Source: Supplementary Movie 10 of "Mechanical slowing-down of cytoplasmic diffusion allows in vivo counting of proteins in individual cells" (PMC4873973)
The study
The authors built a microfluidic chip (MACS) in which a flexible PDMS membrane, pushed down by a pressurised control channel, traps live Escherichia coli against a glass coverslip for microscopy. A modified chip has two inlets, two outlets and extra on-chip valves, intended for collecting a small trapped volume holding a chosen cell.

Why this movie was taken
It belongs to the description of the collection step. The camera looks at the collection outlet, not at the trapping valve. In the procedure, the valves around the trapped volume are closed, the control valve is released, then the collection valves are opened and oil is flowed in. The chips were treated with a water repellent. The related experiments used E. coli expressing GFP or RFP; the strain, imaging channel, frame interval and scale of this movie are not stated. It is a single greyscale panel without labels or clock. What the brighter and darker areas and the small bright spots are is not stated.

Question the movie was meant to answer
What passes through the collection outlet when oil is used to push out the trapped volume?

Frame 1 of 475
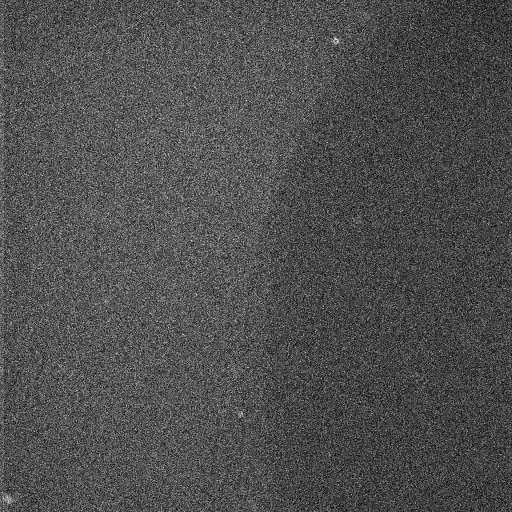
The system is a channel outlet built to deliver a few chosen Escherichia coli. Upstream, and out of view here, a PDMS membrane presses live cells against the coverslip. Each bacterium is a rod about a micrometre wide, and the related strains make GFP or RFP, so a single cell could be recognised by fluorescence. Once the surrounding valves seal off the trapped medium and the membrane lifts, cells should be free to float. They are too small to push against a driven flow, so they go wherever their water goes. Oil does not mix with that water and should push it along as a separate slug, with the cells kept inside because they stay in the aqueous phase; the water-repellent walls should help the oil wet the channel and leave little medium behind. The movie tests whether that slug, and any cell in it, reaches the outlet.

At the start, the outlet shows no recognisable bacterium and no sharp oil–water interface. A dimmer and a slightly brighter region meet along a soft, curved border, possibly a channel wall or two fluids with different background fluorescence. Three small bright spots could be cells, stuck debris or wall defects; one frame cannot show whether they move with the flow.

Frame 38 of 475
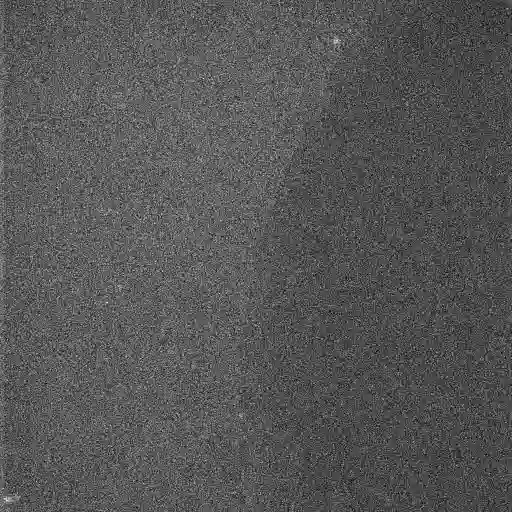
The outlet has not yet received anything recognisable: no cell, slug or oil front crosses the view. The three bright spots keep their places while their brightness only flickers within the noise. This argues against their being bacteria suspended in moving medium, because a drifting cell would be swept along. Even in still water, a free *E. coli* would wander by Brownian motion or swim if motile, although without a frame interval we cannot say how far. They are more likely cells or debris stuck to the glass or PDMS, or defects in the wall.

The curved border also holds its position and shape, which favours a fixed channel edge over an advancing fluid interface, although a stalled interface would look the same. The trapped volume has probably not arrived, either because the oil is not yet flowing or because its front is still upstream. The fixed spots now serve as a reference against which any carried cell should stand out.

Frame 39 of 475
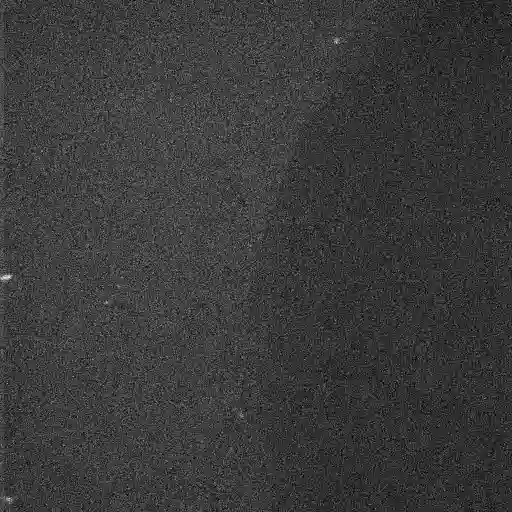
The outlet has probably just received its first carried cell: a compact, elongated object, brighter than any fixed spot, appears at the edge of the view where nothing stood one frame earlier. The spots noted before stay put, so this newcomer has moved in from outside the view or risen into focus, rather than the chip shifting. A fluorescent *E. coli* borne by flowing medium would enter this abruptly, since so small a cell takes on the speed of its water almost at once. Its elongation could be the rod itself or a short streak from travel during the exposure; fluorescent debris could look similar, and one frame gives neither direction nor speed.

No oil–water front accompanies it, so the object is probably in water ahead of the oil, if oil is already pushing. The whole background dims on both sides of the unmoved border, which more likely reflects display rescaling to the bright object than a change of fluid.

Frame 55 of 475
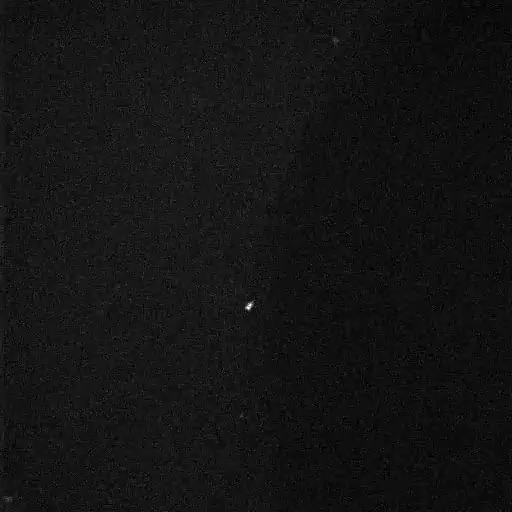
The probable *E. coli* is being carried through the outlet by flowing medium. It crosses from the edge of the view to the soft border on an almost straight course, at a nearly steady pace of one to two body lengths per frame, while the stuck spots stay put. This makes a carried particle far more likely than one rising into focus. Swimming is less likely, since *E. coli* typically interrupts its runs with tumbles.

Its long axis was tilted slightly away from its path, so the elongation is probably partly a rod-shaped body, not just the motion streak considered earlier. In the last frame, as it meets the border, its step shortens by more than a third, its course bends and its body turns more steeply across the path. Rods rotate in this way where neighbouring layers of fluid move at different speeds, as near a wall or where a channel changes shape, which would fit the border being a channel edge. No oil front is visible yet. The stuck spots dim along with the background, again suggesting display rescaling.

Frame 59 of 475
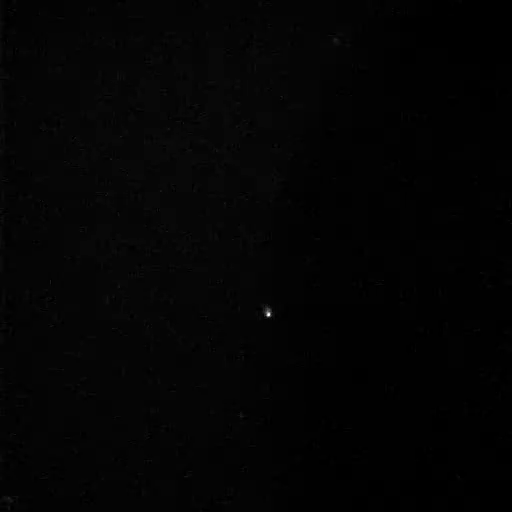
The probable *E. coli* is slowing and turning as it crosses the soft border. Over these four frames each step is shorter than the last, and on average it advances at only about a third of its earlier pace. Near a wall water is held almost still by friction, so a carried cell slows as it drifts close. Where a channel opens into a wider or deeper space the flow slows as well. The outlet flow as a whole may also have weakened; one particle cannot separate these.

The body turns until it lies almost straight across its former path, then shows a compact bright end with a dimmer, blurred end. A rod turned by sheared water and tipping partly out of focus would look like this. It also looks shorter as it slows, so motion during the exposure probably added to its earlier length. Because it passes over the border instead of along it, the curve may be the rim of the exit port and not a simple side wall.

The stuck spots stay put, and no oil front is visible. The background dims further, so brightness cannot be compared safely between frames.

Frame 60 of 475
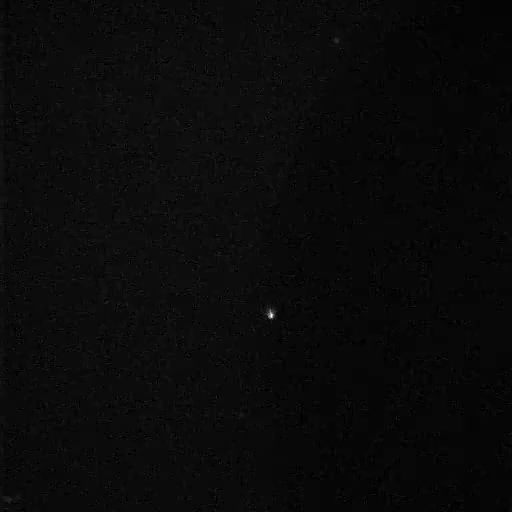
The probable *E. coli* is still creeping over the soft border and has not been swept on through. It advances only a fraction of its own length in this single frame, in the same direction as before, which continues the slowdown. It is therefore in very slow water, either near a surface or where the channel widens, or the outlet flow has weakened overall. It has not clearly stuck, though so small a step could also come from Brownian jitter or from the body turning.

The compact bright end has lengthened into a more upright core within a dim, uneven halo. This is probably the rod still rotating, or tilting and shifting in depth so that part of it blurs. The background and stuck spot look brighter again, as display rescaling would produce if the cell's peak signal had dropped; that would fit slight defocus but cannot prove it. No oil front or second cell has arrived.

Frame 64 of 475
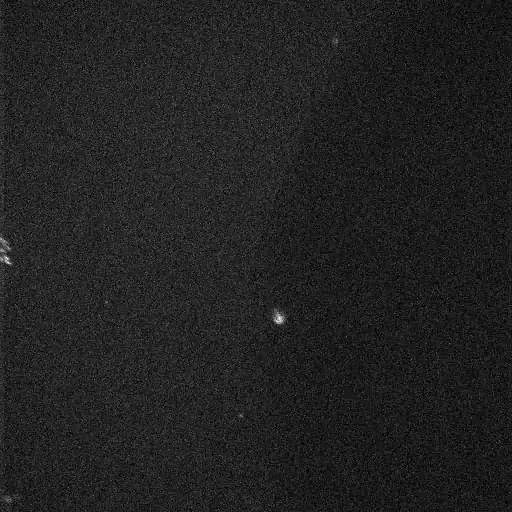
The outlet has probably received a second delivery: a larger group of bright, elongated bodies enters at the edge of the view in the last frame, where none was visible one frame earlier. Several lobes lying side by side suggest a small clump of *E. coli* or neighbouring cells arriving together, although fluorescent debris is possible. The group reached at least a cell length into view in one frame, several times the first cell's present step. This suggests that medium still flows faster upstream and that the first cell's slowdown is local rather than a weakening of the whole outlet flow.

The first probable cell keeps creeping in one direction by small steps that are still shortening, which argues against the Brownian jitter considered earlier. It now lies just past the soft border, so that border is probably not a solid side wall at the cell's depth. Its blurred, broader outline fits a cell leaving the focal plane, as at an exit port where flow turns along the optical axis. The stuck spots hold still, and no oil front is visible.

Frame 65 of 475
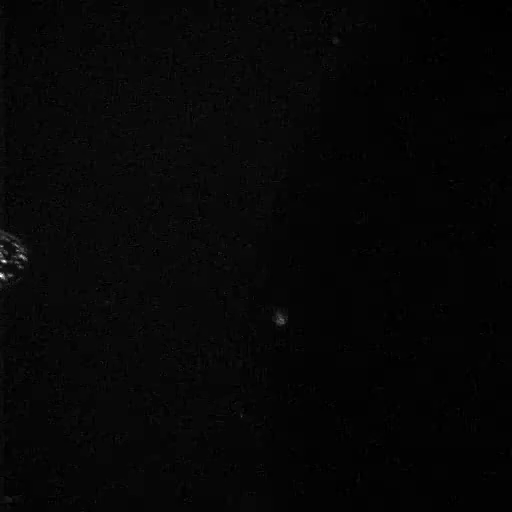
The outlet is probably receiving a compact, rounded packet holding many *E. coli*, not just the few neighbouring cells suggested last time. As more of it enters, numerous separate bright bodies appear behind a smooth, convex front with a faint rim. A loose clump would have a ragged edge, whereas surface tension rounds water surrounded by oil, so this may be an aqueous droplet with cells confined inside. That would mean oil already fills this part of the outlet, with no sweeping front to see. A coherent cell aggregate, or a defocused bright object breaking into speckles, remains possible.

The front advances by roughly one to two lengths of the first object, while that object barely moves, supporting a local slowdown. The inner bodies are nearly as wide as that object was in the channel and only somewhat shorter, and its greater length may be partly motion. It therefore still fits a single, perhaps longer cell, although a small clump is not excluded. The fixed spots hold, and the general dimming again fits display rescaling.

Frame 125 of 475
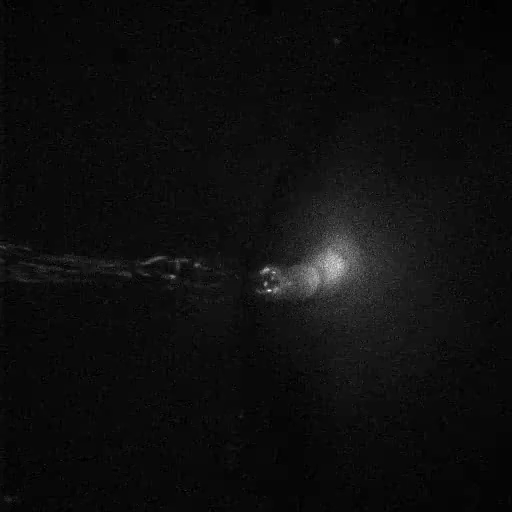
The outlet is delivering many *E. coli*, probably packaged in separate water droplets in oil. A broad, smooth-sided finger packed with bright bodies first advances slowly toward the soft border. Then the tip snaps off: within one frame a round packet full of bright points stands just past the border, and the finger ends well short of it, with the bodies at its new tip unstreaked as if briefly halted. More packets follow, later forming a chain of smaller ones, while the finger narrows and flows faster, its cells drawn into lines by motion during the exposure.

This strongly favours the aqueous-droplet reading over a cell clump, which would not pinch and recoil. In other chips, a thread that does not wet its shallow channel necks and breaks where the channel suddenly deepens, because surface tension drives water into the deeper space (PMC10330193). The break is too fast to follow here. Packets farther along are blurrier and a glow spreads beyond the border, so they probably leave the focal plane within an exit port. The first object drifted on as a small blurred patch until the new droplets crowded over it, which fits a defocused cell, with or without its own droplet. Cell survival cannot be judged.

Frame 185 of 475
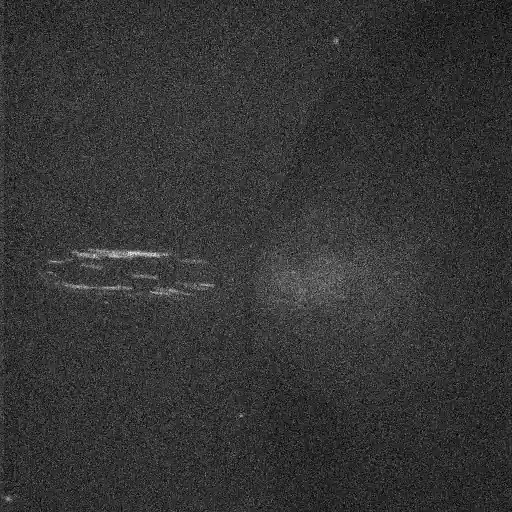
The outlet has passed from a nearly continuous, cell-rich stream to separate, sparser deliveries, as expected if the trapped medium is running out and oil fills the gaps. For most of the interval, a streaked water thread keeps feeding toward the border while packets of bright cells sit just beyond it. The thread then thins until almost nothing remains upstream. Now an isolated, elongated slug approaches the border, with both ends in view and only about a dozen resolvable streaks inside. The glow beyond has faded sharply relative to the fixed spots, so earlier packets have probably been carried deeper or away.

The streaks run parallel to the channel, as moving *E. coli* would during an exposure; the longest may be several cells in line. Many trace the slug's outline. In other oil–water systems bacteria can adsorb at the interface, but flow inside the slug could also bring them there. Confinement within a closed outline strengthens the case for intact water slugs carrying cells.

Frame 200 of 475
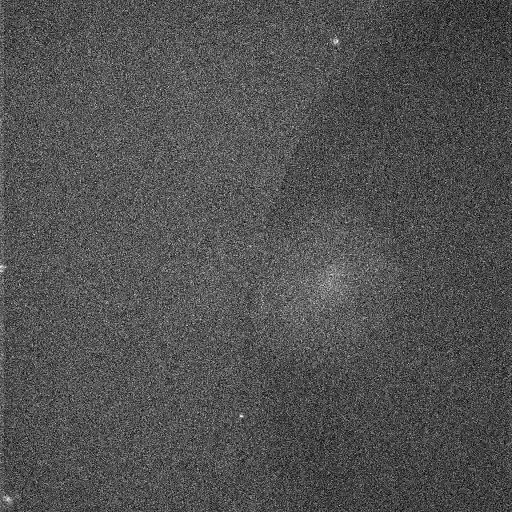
The outlet has delivered the isolated slug, turning it from an elongated body into a compact packet that then probably left the focal plane. In the first frame the slug is caught crossing the border: a bulb has swelled beyond it, a narrow waist lies at it, and two trailing lines of *E. coli* converge from behind. One frame later everything is a small oval packet, its cells mostly around the rim and no longer drawn into long streaks. A loose cell clump would not neck and round up like this, whereas water flattened in a shallow channel would be drawn by surface tension into a deeper space. The loss of streaks fits abrupt slowing.

The packet then blurs into a disk, its cells no longer resolvable, and overlaps the glow of an earlier packet, so the light looks two-lobed. Over about eight frames the disk more than doubles in width and shifts away from the border while the fixed spots stay sharp. This supports droplets moving along the optical axis; bleaching alone would not spread the signal. The channel upstream is otherwise empty, as oil would leave it, but a bright object now touches the entry edge and may be the next delivery.

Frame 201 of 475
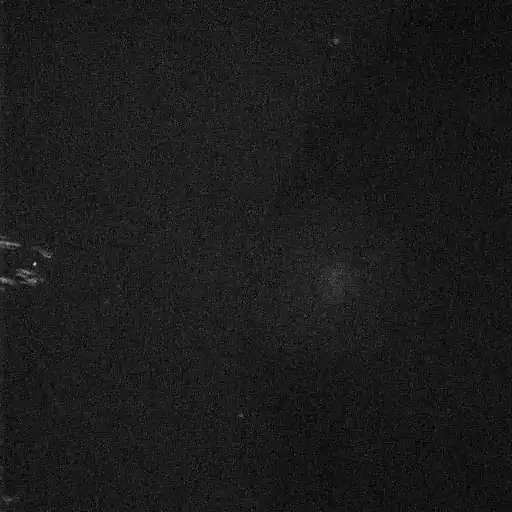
The outlet is receiving its next delivery, probably another water slug carrying *E. coli* in oil. The bright object at the entry edge has been followed by a group of elongated bodies, so it was probably the slug's leading tip. The bodies lie in two bands with a nearly empty middle, as the previous slug's cells did. This repeat supports cells gathering along the water's margins, held there by the interface or by circulation inside the slug; the rear is still out of view.

The front has moved several cell lengths in this one frame, so cells riding with it should streak, and most do. One compact point near the front is not drawn out like its neighbours, so it is probably not travelling with them. It may be a cell held for a moment against the wall or in nearly still water, although a slow-moving speck of debris is possible.

The earlier droplet's glow remains beyond the border. Its dimming matches that of the background and fixed spots, so it need not mean further loss.

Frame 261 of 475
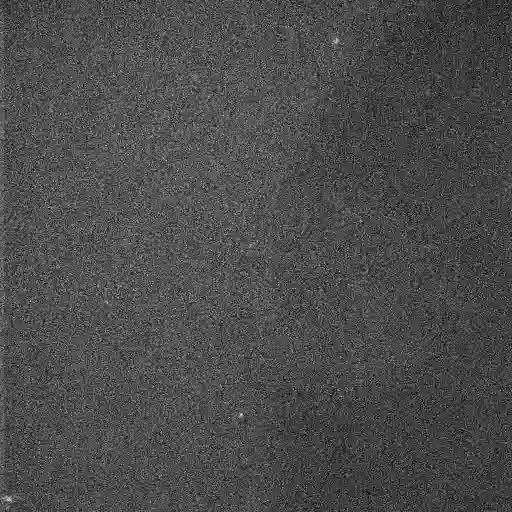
The outlet passes two cell-carrying slugs, one after the other, and empties after each. The slug that was entering crosses in a few frames with its *E. coli* in two marginal bands, narrows to a waist at the border with a bulb beyond it, and is a compact packet one frame later. The unstreaked point keeps exactly its place while the slug slides past it and is gone once the rear has passed, so it was probably a cell held briefly at the wall and then swept off. A second slug enters 32 frames after the first, again with a sparse middle, and rounds up just past the border in the same way.

Each packet then blurs into a disk that widens at about the same steady rate and drifts away from the border. As the second disk spreads, its peak dims about eightfold but its total light falls by less than half, so loss of focus explains most of the fading. This supports droplets leaving along the optical axis through an exit port, not a stalled packet bleaching. The small glow farther from the border was there before these slugs arrived, so it is the remnant of an older packet drifting out.

By the end the channel holds no moving cells and no new ones have stuck, as expected if oil flushes water cleanly off water-repellent walls. Cells stuck too dimly to see cannot be excluded.

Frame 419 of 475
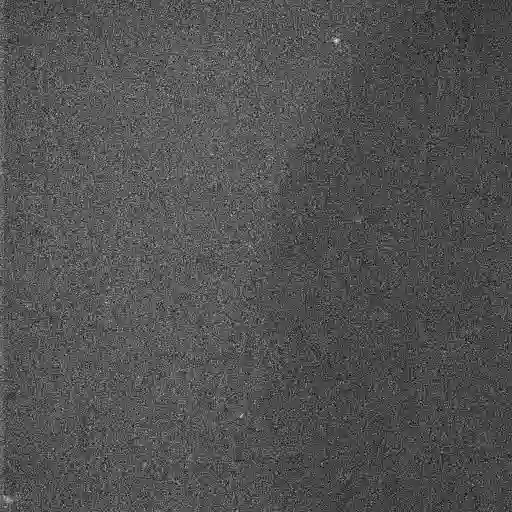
The outlet delivers two more slugs, far apart, and then clears. The first enters at frame 278 and the second, longer, at frame 358, each carrying *E. coli* mostly along its margins with a sparse middle. Both cross in about five frames and gather into compact packets just past the border. The longer one narrows as its tip goes through, then shows a bulb with a thin tail, as water drawn through a constriction into a deeper space would. The packet blurs into a broad disk whose total light hardly changes while its width more than doubles, so its cells are going out of focus and the fading is not mainly bleaching.

Slug entries have spread out, 32, then 46, then 80 frames apart, yet these slugs travel about as fast as the earlier ones. The driving flow has therefore not obviously slowed; more probably little water is left and the remnants arrive at longer intervals, perhaps released from corners or valves upstream.

The border looks crisper once the last disk has gone, so the haze there was probably out-of-focus light from departing cells. Faint points in the channel were already present at the start, so they are not bacteria left by these deliveries. One point beyond the border, very faint at first, has roughly doubled against the fixed spots; it may be gathering material or coming into focus.

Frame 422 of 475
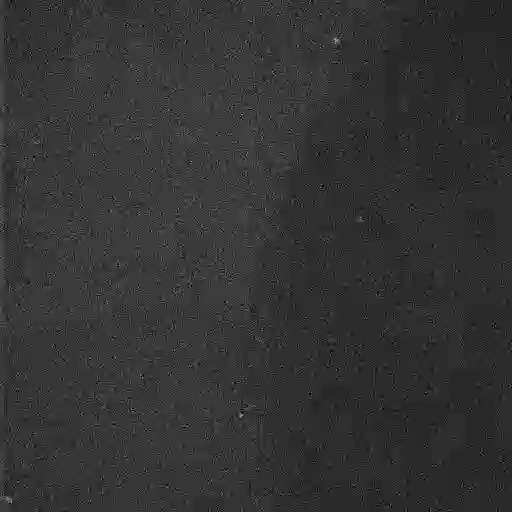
The outlet passes nothing recognisable over these frames: no cell, droplet or oil–water front enters or leaves, and the border keeps its place. The channel has therefore probably stayed filled with oil since the last packet left, though still oil, flowing oil and cell-free water would look alike without something carried in them. The established stuck spots hold position, so if any are *E. coli*, they are attached rather than waiting in moving medium.

The only clear change is in the last frame, where the background darkens on both sides of the border at once, while the fixed spots remain visible. A new fluid would sweep across from one side, so this is more likely display rescaling or a change in illumination. Earlier dimming of this kind came with a bright delivery, but none is visible now; one just reaching the entry edge is only a guess.

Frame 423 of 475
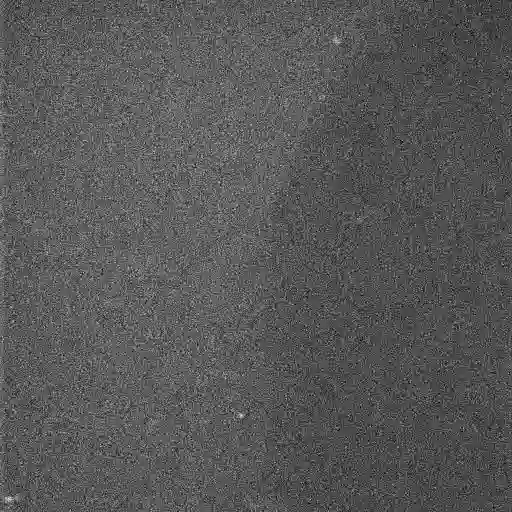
The outlet still delivers nothing recognisable: no *E. coli*, droplet or oil–water front lies in the channel or just past the border. The previous frame's darkening has reversed in a single step on both sides of the border, and the noise grain has strengthened with it. That favours display rescaling over a change of fluid, although a brief flicker in illumination is not excluded.

My guess that a delivery was just reaching the entry edge now looks unlikely, because earlier slugs were visible inside the channel one frame after they entered. The clearest stuck spots keep their places, so they are attached cells, debris or wall defects, not cells in moving medium. A fainter point beyond the border is no longer distinct, but it is too close to the noise to count as a cell leaving. The channel is probably still filled with oil, though whether that oil is flowing cannot be seen.

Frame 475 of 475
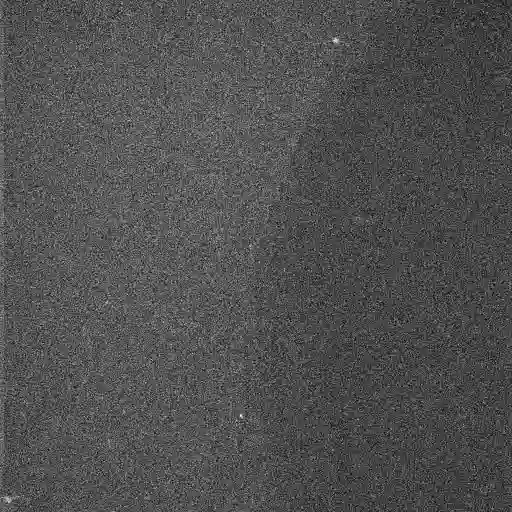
The outlet ends the movie apparently cleared: no moving *E. coli*, droplet or oil–water front appears in the channel or just past the border in any of these frames, and no new haze marks a departing packet. Each earlier slug stayed in the channel for about five frames, so another like them would have been seen. Delivery may therefore have finished, with oil left in place of the trapped medium. This wait, 117 frames since the last slug entered, is longer than any earlier gap, but the gaps had been lengthening, so one more late slug is possible. Still oil, flowing oil or cell-free water would look the same.

The clearest attached spots hold position to the end. The faint point beyond the border, which I said was no longer distinct, stays in the same place, so it is another attached cell, debris or wall defect and not a departing one. The whole view darkens briefly more than once and recovers with no visible delivery, again favouring display or illumination over a change of fluid.

Overall, the movie supports bright, probably bacterial, contents leaving in separate water packets carried by oil. It does not show whether the cells survived or whether a chosen cell was among them.

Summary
The chip is designed to seal *E. coli* in a small volume of medium, release them by lifting the membrane, and push them out with oil. Because cells travel with their water, they should leave inside whatever water the oil displaces. Three attached spots keep their places throughout, serving as fixed references. The outlet is empty at first, then carries one small bright object from frame 39, which turns and slows as it crosses the curved border at the channel's end (frames 55–60). A rounded front with many bright bodies enters at frames 64–65 and grows into a finger, whose tip snaps off as a round packet between frames 75 and 76. A streaked, narrowing thread then feeds a chain of packets until about frame 175. Packets blur beyond the border, probably by leaving focus in a deeper exit. Five separate slugs follow, entering at frames 182, 200, 232, 278 and 358. Each crosses in about five frames, gathers into a compact packet past the border and spreads into a fading disk. Nothing more passes up to frame 475.

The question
Bright, cell-sized bodies, probably fluorescent *E. coli*, pass the outlet in separate rounded packets that are most likely water droplets in oil. The movie answers this partly. Frame 65 shows many bodies behind a smooth front, frame 76 a round packet beyond a recoiled finger, and frame 185 a slug closed at both ends. Frames 186, 205 and 364 catch slugs narrowed to a waist at the border, with a bulb beyond. Surface tension explains this better than a loose cell clump would; in other chips, threads that do not wet the walls neck where a shallow channel deepens (PMC10330193). However, no oil front is seen, the snap-off is faster than one frame, and neither fluid nor bodies are identified by a stated label. The movie does not show that all trapped cells left, that they lived, or that a chosen cell was delivered.

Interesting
First, cells fill the early, slow finger (frames 68–74) but mostly outline the later, faster slugs, with a sparse middle (frames 185, 204, 236, 280, 362). They may adsorb to the oil–water interface, as another bacterium does on silicone oil (PMC6539085), or be carried there by the circulation that oil flow drives inside droplets (PMC8304737). The pattern is fairly clear, its cause uncertain. Stopping the flow, adding surfactant, and comparing cell-sized beads would separate these; adsorbed cells should stay at the rim.

Second, the gaps between slugs lengthen, 18, 32, 46 and 80 frames, while the slugs keep about the same speed. This suggests that the water is running out, not that the flow is slowing, and that one trapped population is split among many droplets, some delivered late. I am sure of the splitting and the gaps, unsure of the cause. Imaging valves and outlet together, with GFP and RFP cells trapped in known places, would show which cells travel together.

Third, the first object travels alone, well ahead of the others (frames 39–60). Its width and light are close to those of single bodies in the next packet, so it could be one cell, though a pair or debris is possible. No water boundary is visible around it. Faster, higher-magnification imaging with a water dye would tell whether it has its own droplet; culturing single droplets would test survival.

